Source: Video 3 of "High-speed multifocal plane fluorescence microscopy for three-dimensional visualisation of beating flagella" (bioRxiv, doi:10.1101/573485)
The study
The author splits the microscope light path so that one camera records four focal planes at once, and uses this to follow flagellum movement in 3D in the swimming parasites Trypanosoma brucei and Leishmania mexicana.

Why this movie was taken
It shows live L. mexicana promastigotes with the flagellar membrane protein SMP1 tagged with mNeonGreen at its endogenous locus, so the signal marks the flagellum. Cells swim in medium in a 250 µm deep chamber at 28°C, with focus away from the coverslip. Left (A): the four aligned sub-images. Right (B): the same images after blur and background subtraction. Colour shows focal plane offset, not different markers: red 0.00, green 2.72, blue-green 4.03, blue 5.57 µm. Captured at 200 Hz (5 ms per frame), about 3 s according to the text; no clock is printed, and many file frames appear to be repeats. Scale bar 10 µm.

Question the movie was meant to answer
What three-dimensional shape does the flagellum take as it beats, and how close is the beat to a single plane?

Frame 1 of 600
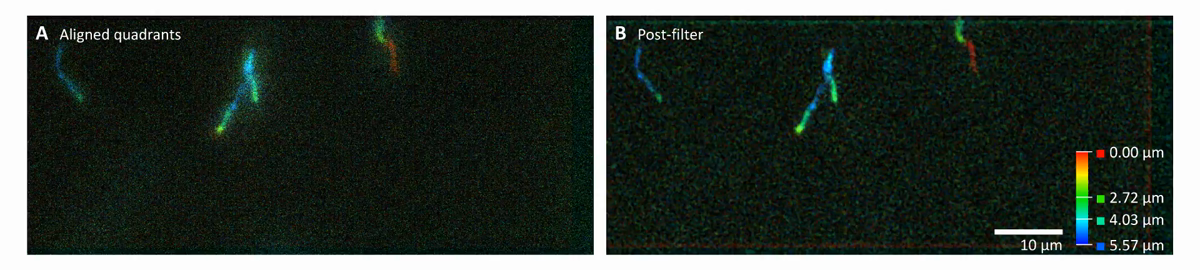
Each Leishmania promastigote swims with a single flagellum that emerges from the front of an otherwise unlabelled cell body. SMP1::mNeonGreen marks the flagellar membrane, so the signal traces the shape of the axoneme inside, the 9+2 microtubule bundle with its attached paraflagellar rod. Dynein motors slide neighbouring doublets, and structural constraints turn that sliding into bends. From other work, waves running tip to base pull the cell forward flagellum-first, at roughly 20 beats per second, while slower, asymmetric base-to-tip beats turn it. At 5 ms per captured image, a fast beat should be sampled about ten times. The experiment asks whether these bends stay in one plane.

Here flagella from at least three places are caught mid-bend and cross several focal depths. The leftmost is kinked and rises from the 5.57 µm plane toward 4 µm at one end; the one cut off by the field edge runs from about 2.7 to 0 µm. The central signal forks into a long and a short arm, both reaching about 2.7 µm. It could be one sharply folded flagellum, two overlapping cells, or a dividing cell with a short new flagellum. Depth change alone does not show a non-planar beat, since a flat wave in a tilted cell would also cross planes.

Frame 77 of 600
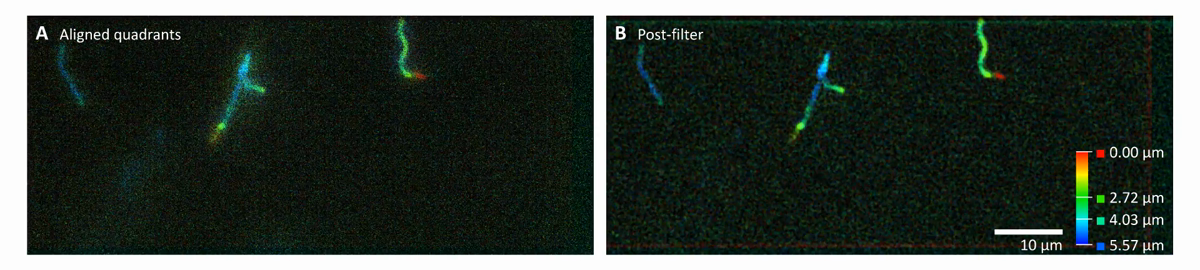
The flagellum entering from the field edge is beating steadily, about once every 10-11 frames, or 19 Hz at 5 ms each. Each new bend forms at the free end, hooks it sharply sideways, then travels rearward at roughly 200 µm/s as the flagellum straightens. Dynein-driven sliding is therefore producing a tip-to-base wave, the mode that pulls Leishmania forward and is reported at about 20-25 Hz [PMC7595685]. Depth follows the bends: sections bowed to one side lie near 2.7-4 µm, while those bowed to the other side and the tip lie near 0 µm. A nearly flat wave in a plane tilted to the focal planes would give this pairing, though a modest out-of-plane component could be hidden.

In the central cell the short arm swings outward while the long arm stays fairly straight; the long arm's far end repeatedly changes depth and gains or loses signal at 0 µm. The fork persists through this, which makes chance overlap or a folded flagellum less likely and favours a dividing cell with old and new flagella. The leftmost flagellum bends far more slowly: its arc straightens, then bows again over the whole interval, with no travelling wave.

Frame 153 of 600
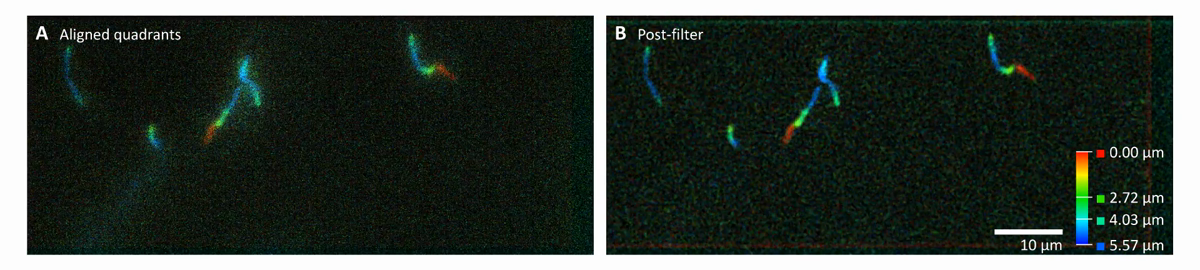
The flagellum at the field edge pulls its cell forward on a regular tip-to-base wave. It hooks at the tip, passes the hook rearward and straightens about every 11 frames, near 18-19 Hz at 5 ms each, and advances about 3.5 µm into the field, roughly 9 µm/s; its rear end now lies inside the edge. Because bends start at the tip and run rearward, the flagellum leads and the unseen body is towed behind it. Depth still follows bend side, even when the flagellum looks nearly straight, as expected for a roughly planar wave in a tilted plane.

The central cell hardly advances. Its short arm swings steadily toward the long arm, whose far end reaches 0 µm, so the two probably move independently on a dividing cell. Near it, a fourth flagellum, earlier only a blur, enters focus from beyond the 5.57 µm plane in pulses seven to eight frames apart, its end now near 2.7 µm. Those pulses are probably its own beat, near 27 Hz, lifting the tip into range once per cycle.

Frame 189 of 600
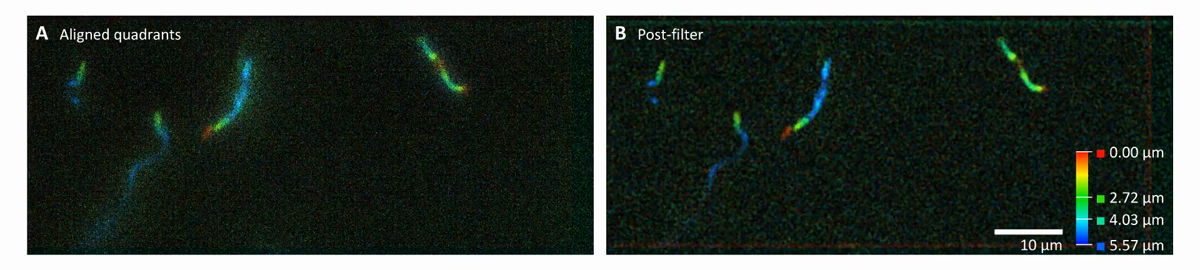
The central cell loses its fork in projection as the short arm swings inward and closes against the long one. It nears the long arm's base, then can no longer be resolved separately where the long arm now bows outward near 5.57 µm. Meanwhile the long arm's far end leaves 0 µm and returns. Old and new flagella sharing an exit on a dividing cell would explain this, but the gap that intermittently separates the long arm from the junction means a second cell is not excluded.

The fourth flagellum advances about 2 µm tip-first as its tip sweeps from side to side. A travelling wave is probably pulling in a body still deeper than 5.57 µm: the S-shaped rear comes into and out of range.

In the field-edge flagellum, hooks repeatedly put the tip at 0 µm, while straighter phases bring it nearer 2.7 µm, again fitting a tilted, roughly planar beat. The leftmost flagellum foreshortens and breaks up at its deep end, probably because it is tilting out of range.

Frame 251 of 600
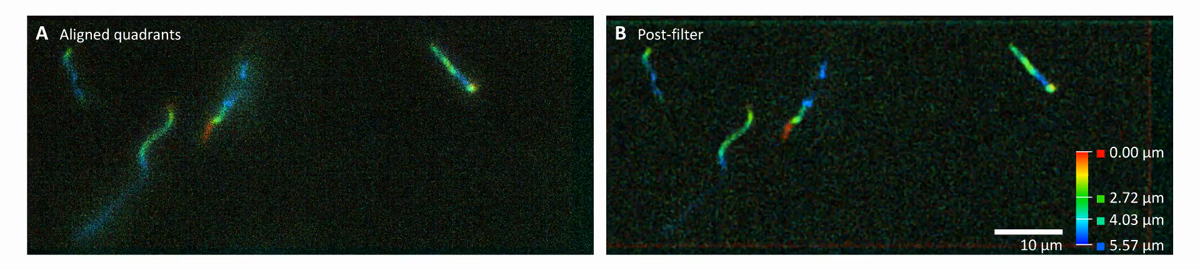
The field-edge cell keeps swimming while slowly rolling about its long axis. Its flagellum repeats hook, extension and straight shaft about every 10-11 frames, near 19-20 Hz at 5 ms each, and advances about 2 µm. The nearly straight shaft with a bright, compact tip is one phase of each beat, when the newest bend points along the optical axis. At matching phases the sideways hook shrinks a little, and a plane fitted through a whole beat lies about 65-70° from the focal planes. More of the bending is therefore in depth, as a roughly planar wave turning toward its edge would appear.

The fourth flagellum continues tip-first, gaining 2-3 µm as its tip climbs from about 3 to 0 µm. More of its length comes into range, revealing opposite bends along an S-shaped wave.

The central long flagellum flexes without clear progress: an elbow near its free end moves toward the junction over about a dozen frames, then another follows, so it too carries a tip-to-base bend. The gap beside the deep segment opens as that bend passes, probably because part of the shaft dips beyond 5.57 µm. The leftmost flagellum becomes continuous again, probably tilting back into range.

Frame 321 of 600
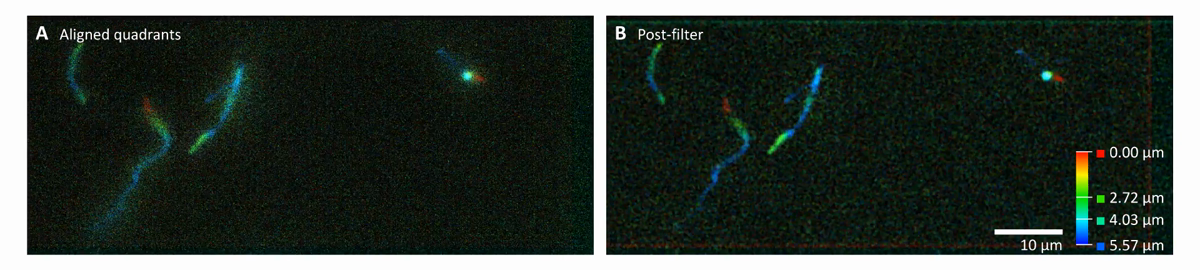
The field-edge cell rolls until its beat plane stands almost edge-on. Its flagellum still beats about every 11 frames, and in each cycle the shaft dims toward 5.57 µm while one compact spot carries signal from several planes and the tip emerges beyond it at 0 µm. That is what a steep, nearly axial segment would look like as a depthward bend passes. Between these phases the shaft extends again, so the foreshortening belongs to the beat, and the sideways hook seen earlier has almost vanished. The cell still advances about 1.7 µm, roughly 5 µm/s in projection.

The fourth flagellum repeatedly reverses its bends as its S-shaped wave passes. Depth deepens from a 0 µm tip to a 5.57 µm rear whichever side is bowed, so here the tilt is mostly along the flagellum's axis and the bending mostly lateral, again compatible with a roughly planar wave. Its tip advances only about 1-1.5 µm in projection.

The central long flagellum stays in place while its far end leaves 0 µm only late. A short deep piece reappears beside it, now on the opposite side from where the short arm closed, which again favours a second flagellum. The leftmost flagellum folds into a hook, then reopens into a smooth arc.

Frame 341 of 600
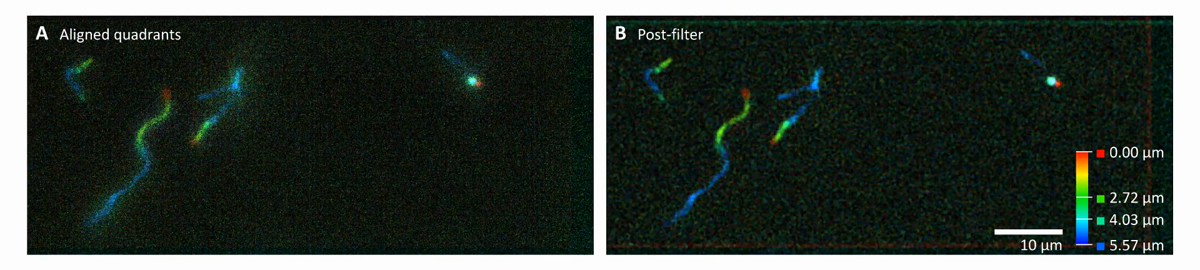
The fourth cell is swimming on a tip-to-base wave, now sampled closely enough to show direction. A bend to one side forms behind the tip and shifts rearward while the opposite bend replaces it. Averaged over the beat, the tip gains about 1 µm, consistent with the wave pulling the cell flagellum-first.

The field-edge flagellum cycles through the same three shapes twice: a multi-plane spot with the tip at 0 µm, an extended shaft with its far part near 2.7 µm, and a deep shaft with a compact end. Each cycle takes about ten frames, near 20 Hz if one file frame is 5 ms. With its beat plane nearly edge-on, most of each bend lies in depth and little shows sideways. The cell advances a little under 1 µm.

The central short arm clearly rejoins the deep end of the long arm, restoring the fork and favouring a dividing cell. The leftmost flagellum holds an arc, then kinks, bending more slowly or irregularly.

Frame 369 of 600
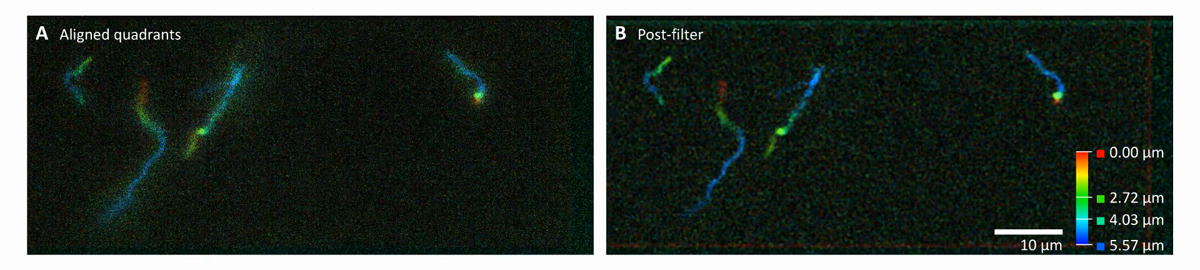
The two swimming cells keep a regular beat, one seen from the side and one mostly in depth. The fourth cell nearly repeats its S-shape every eight frames, about 25 Hz at 5 ms each, with bends running from tip to base. Its flagellum gains about 2 µm tip-first while staying ordered from a 0 µm tip to a 5.57 µm rear, so the lateral wave runs along a steadily inclined cell axis.

The field-edge flagellum alternates between compact and extended shapes every ten or so frames. Its cell has rolled past the edge-on view: late in the interval its bends widen again and the hook appears on the opposite side of the shaft from before. A flat wave carried round by body roll would do this.

Beating does not guarantee swimming: the central long flagellum kinks and straightens near its far end, with each kink shifting toward the junction, yet its base stays put. Opposing movements or a body dividing could explain this. Its short partner fades in and out, probably at the depth limit. The leftmost flagellum holds one bend for about three of its neighbours' beats, suggesting a pause.

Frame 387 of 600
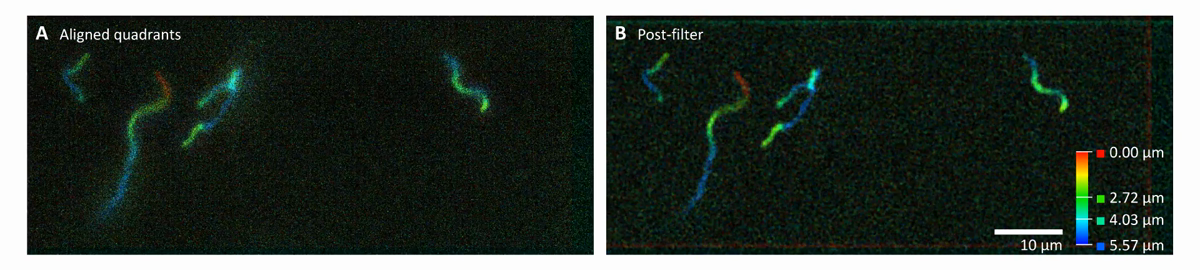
The central pair now looks more like one connected, probably dividing cell. Its short flagellum emerges from the deep limit, and its free end climbs steadily to about 2.7-4 µm. The junction also rises, from near 5.57 to about 4 µm, while the long flagellum's far end loses its 0 µm signal. This see-saw fits a shared body rolling or pitching, although active bending could contribute and the body is unseen. It also supports depth loss as the cause of the short arm's fading. The long arm still kinks and straightens at its far end.

In the fourth cell, bends move visibly rearward from the tip, travelling farther than their own width within a few frames. The wave repeats about every 7.5-8 frames, near 26 Hz at 5 ms each, and the tip gains about 1.5 µm. The field-edge flagellum repeats its shapes at about eleven frames (18 Hz), so the two cells beat independently, each at its own frequency. Its bends also widen sideways as its beat plane keeps rolling away from the edge-on view. The leftmost flagellum still holds its bend, extending its apparent pause.

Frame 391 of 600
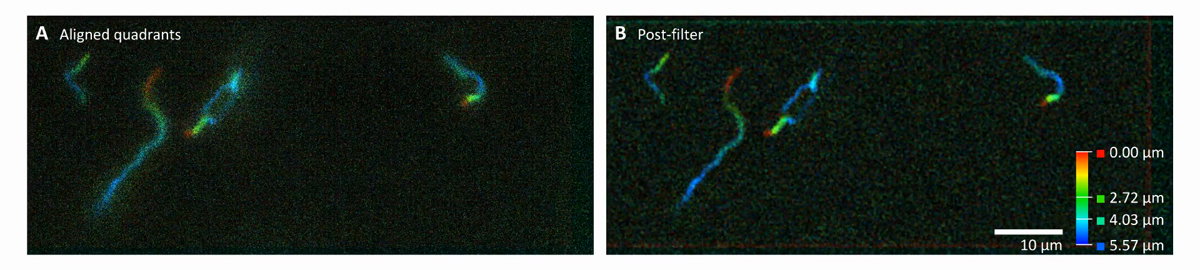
The fourth cell passes through about half a beat, so its wave direction can be followed directly. As the tip swings over, a new bend grows behind it and the bend on the opposite side travels about 5 µm rearward, roughly 250 µm/s at 5 ms per frame. That travelling bend deepens from about 0-2 µm to about 4 µm, keeping to the flagellum's inclined axis; the bend ahead of it flattens toward the base. The cell itself barely advances in this time.

The field-edge flagellum changes from an S-shape to a hook, its tip rising to 0 µm while the bend behind it sinks toward 5.57 µm. Sideways and depth bending occur together, as a flat wave in a tilted plane would predict.

The central long flagellum kinks more sharply and its far end regains 0 µm while the short arm deepens and closes in. This quick reversal favours active bending or beat-driven rocking over the steady body roll I suggested earlier. The leftmost flagellum remains paused.

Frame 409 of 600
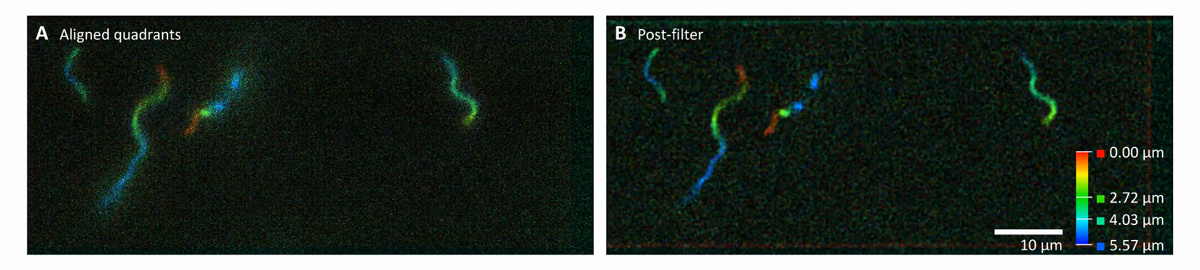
The two swimmers hold steady, independent rhythms. The fourth cell completes slightly more than two tip-to-base waves, nearly repeating its S-shape after about 7.5 frames, and the field-edge flagellum goes from hook through extended S-shape back to hook in about 11, giving about 27 and 18 Hz at 5 ms each. Depth patterns return with the shapes, so depth is tied to beat phase. The field-edge cell moves more than 1 µm tip-first while its heading turns; the fourth cell gains less than 1 µm in projection. Its tip already lies at the 0 µm limit, so any further climb along its inclined axis would be hidden.

In the central pair the short arm closes against the long one until they cannot be separated. The long arm then breaks into compact spots and deep gaps, while its 0 µm end lengthens and kinks sideways. It probably now bends steeply in depth, partly beyond 5.57 µm.

The leftmost flagellum ends its pause late: its sharp bend relaxes into an arc as its shallower arm sinks toward 4 µm.

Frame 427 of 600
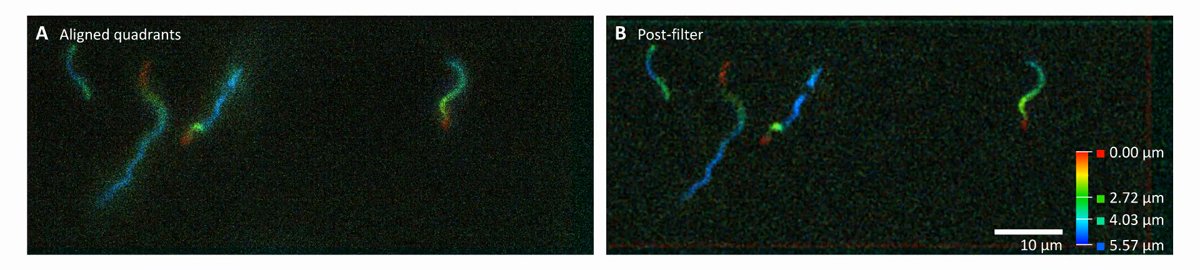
The fourth cell's dynein-driven wave is strikingly regular. Its bends match in shape after 15 frames, with another near-match midway, so each tip-to-base wave takes about 7.5 frames, close to 27 Hz at 5 ms each. Averaged over the beat, its tip gains nearly 1 µm, so the wave is still pulling the cell slowly forward. The field-edge flagellum repeats hook, downswing and S-shape about every 11 frames (18 Hz) and shifts about 1 µm tip-first per cycle, consistent with slow propulsion; its bends look wide because its beat plane now lies closer to the focal planes.

In the central pair, the long arm regains a continuous, gently wavy 5.57 µm section, so its earlier gaps probably reflected bending or tilt rather than separate flagella. Its free end leaves 0 µm for about 2.7 µm and then returns, while its base stays put. A compact multi-plane spot now marks a steep bend between the shallow and deep parts. The short arm remains unresolved. The leftmost flagellum opens further and its lower end becomes the shallower one, probably through slow bending with a change in tilt.

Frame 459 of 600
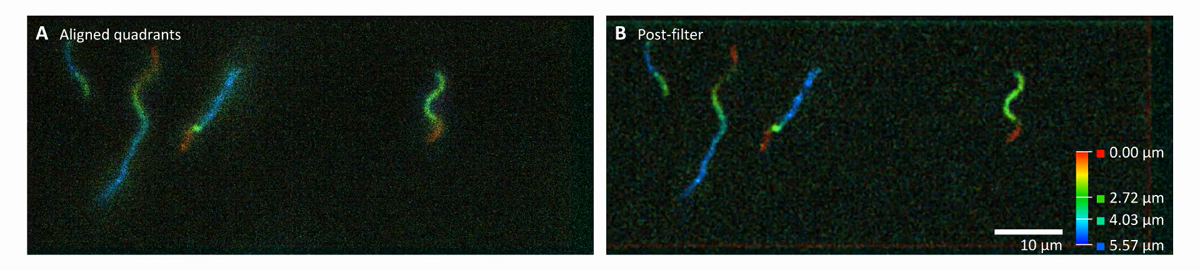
The field-edge cell is pulling itself forward on a wave now seen mostly from the side. Its flagellum alternates between an S-shape and a deep hook, covering about three beats in 32 frames: matching shapes return after 10-11 frames, each slightly later in a tip-to-base wave. That gives about 19 Hz at 5 ms per frame. The flagellum advances about 3 µm tip-first.

As its rear rises from about 4 µm, most of the shaft comes to lie near 2.7 µm while bending widely, as expected if a roughly planar beat has turned nearly parallel to the focal planes. Only the tip departs strongly, at 0 µm in the S-shape but deeper in the hook, so tilt or slight out-of-plane bending remains.

The fourth cell's shapes recur after 22-23 frames, compatible with three beats near 26-27 Hz, and its tip gains about 2 µm. The central long arm flexes beyond its steep bend without moving its base; its partner stays unresolved. The leftmost flagellum barely changes.

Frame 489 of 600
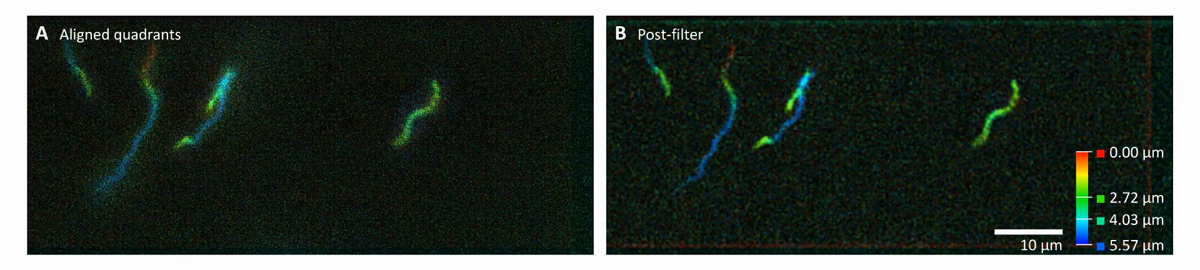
The field-edge flagellum now shows most directly how flat its beat is. It alternates between an S-shape and a hook through about three cycles, returning every 10-11 frames (19 Hz at 5 ms each). Meanwhile its tip loses the 0 µm signal, and by the last S-shape nearly the whole wave lies close to 2.7 µm. Probably the cell has rolled until its beat plane lies close to a focal plane. The bend of the hook reads slightly shallower than both arms, as expected if a modest tilt remains.

The fourth cell weakens its stroke without losing its rhythm. Its tip-to-base wave continues, but the sideways amplitude falls from about 2 µm to little more than 1 µm, the flagellum looks almost straight for several frames, and the tip stops advancing. Less thrust from smaller bends would explain the stall; the frames do not show what reduced the bending.

In the central pair, the short flagellum reappears and swings away from the long one, restoring the fork. Its free end reaches about 2.7 µm as the junction rises toward 4 µm, while the long arm's far end leaves 0 µm. This repeats the earlier see-saw, reviving shared-body rocking on a dividing cell, with active kinking superimposed. The leftmost flagellum straightens slightly.

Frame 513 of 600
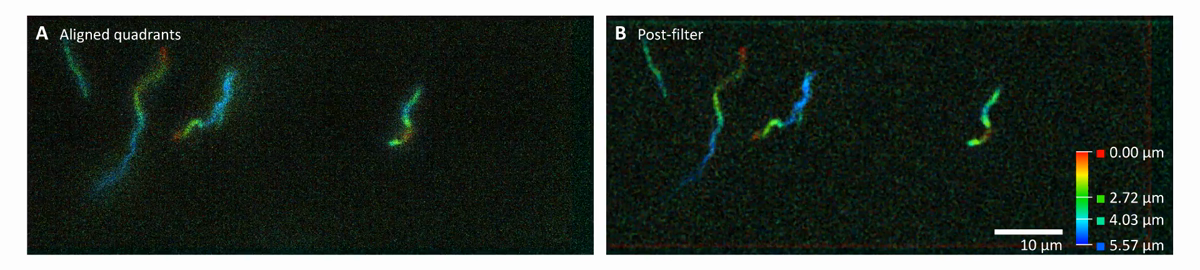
The central pair again behaves like two linked flagella on one rocking, probably dividing, cell. The short flagellum's free end swings inward, crosses the long flagellum in projection and emerges on its other side, sinking from about 2.7 toward 4 µm. It appears to pass over the long one's deeper 5.57 µm section, so their earlier merging was probably overlap, not loss of the short flagellum. Body roll would explain a crossing with a depth change, but active bending could contribute. The long flagellum meanwhile keeps kinking, its far end repeatedly regaining 0 µm.

The field-edge flagellum stays flat only briefly. Its hooks still recur about every 11 frames, but its tip reaches about 4 µm, and in the last hook the bend lies near 0-1 µm between deeper arms. The cell's roll has tilted the beat plane the other way, so the side bowed outward is now the shallow one; a single tilted plane fits that hook to within about 0.2 µm, so it needs no out-of-plane bending.

The fourth cell still beats with reduced sideways amplitude, once every 7-7.5 frames, and makes no headway until its bends begin to deepen again at the end. The leftmost flagellum straightens near 4 µm.

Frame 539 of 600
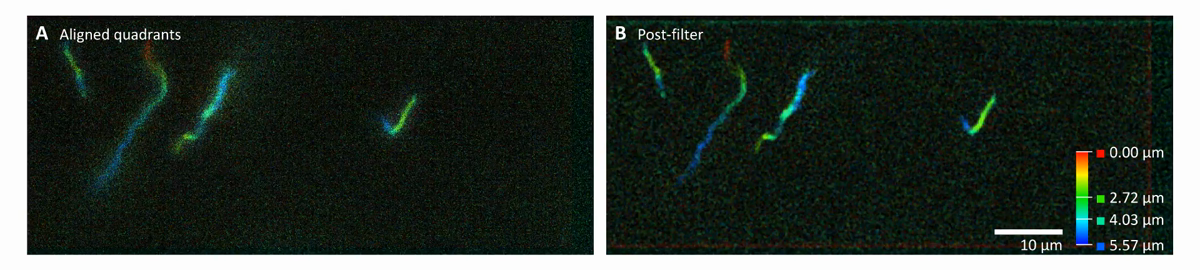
The field-edge cell's tilt has reversed: its hooks now drive the tip to about 5.57 µm, where earlier ones lifted it to 0 µm, while the shaft lies near 2.7 µm. Coming after the brief flat phase, this suggests slow rolling carried a largely planar beat through the focal plane. Hook shapes deviate from a single tilted plane by only about 0.3-0.6 µm, less than the gap between focal planes, so a small out-of-plane component cannot be resolved or excluded. The cell keeps advancing, by about 1.5-2 µm.

The fourth cell is clearly swimming again. Its bends have regained their width, its S-shape nearly repeats after 22 frames, compatible with three beats near 27 Hz, and its tip gains about 1 µm while keeping its inclined depth order.

In the central pair, the short flagellum is briefly separate beside the long one, then overlaps it again, adding signal near 4 µm. The long one's far end keeps kinking and moving in and out of 0 µm without moving the base. The leftmost flagellum stays nearly straight but tilts, one end rising to 2.7 µm as the other sinks toward 5.57 µm, more likely slow cell reorientation than beating.

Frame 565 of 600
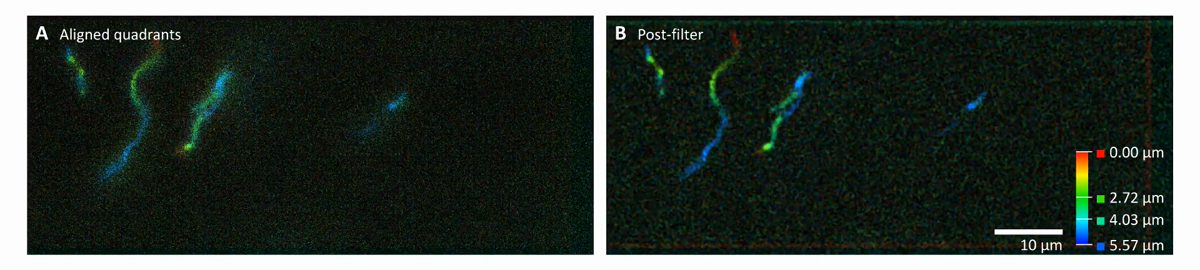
The field-edge cell is sinking out of the imaged depth. Its hooks still recur about every 10-11 frames, near 19 Hz at 5 ms each, but at matching phases its shaft deepens from about 2.7 to 4 µm, and its extended shape finally lies near 5.57 µm and fades. As its tip was already its deepest part, flagellum-first swimming along an inclined axis would probably carry it down, while it still moves about 1-1.5 µm sideways in projection. Further roll or pitch could contribute.

The short flagellum of the central pair swings outward with its free end near 2.7 µm, then returns while sinking to about 4 µm. Its connection to the deep junction stays visible throughout, supporting one dividing cell. Meanwhile the long flagellum kinks several times, so the partners do not beat in step.

The fourth cell repeats its shape after 22 frames and gains about 1 µm tip-first. The leftmost flagellum forms a shallow kink, its middle rising above both ends, so it is bending weakly again as well as tilting.

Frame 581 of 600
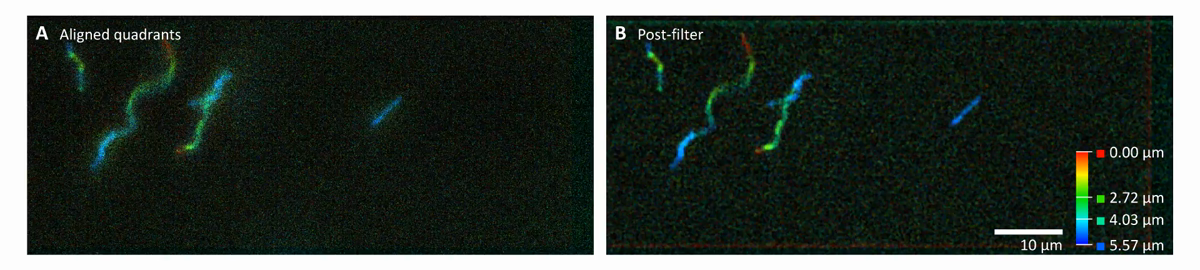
The central long flagellum proves to be beating with its own slow tip-to-base wave. A kink forms near its free end, moves about 3-4 µm toward the junction, and a similar hook then replaces it at the tip after 16 frames. That is roughly 12 Hz at 5 ms each, slower than either swimmer. Its base does not visibly advance in this interval, so wave direction alone does not ensure fast swimming; drag from a dividing body or a partner out of step could explain this. The short flagellum swings out from alongside it, its free end sinking between 4 and 5.57 µm.

The fourth cell repeats its wave every seven to eight frames (about 27 Hz). Its rear bends sharpen and brighten near 5.57 µm, and its visible rear shifts about 1 µm toward the tip, probably as more of the basal flagellum enters range.

The field-edge flagellum still cycles in about 11 frames. Its earlier fading was therefore partly a beat phase, although matching shapes now lie deeper, supporting continued sinking. The leftmost flagellum barely changes.

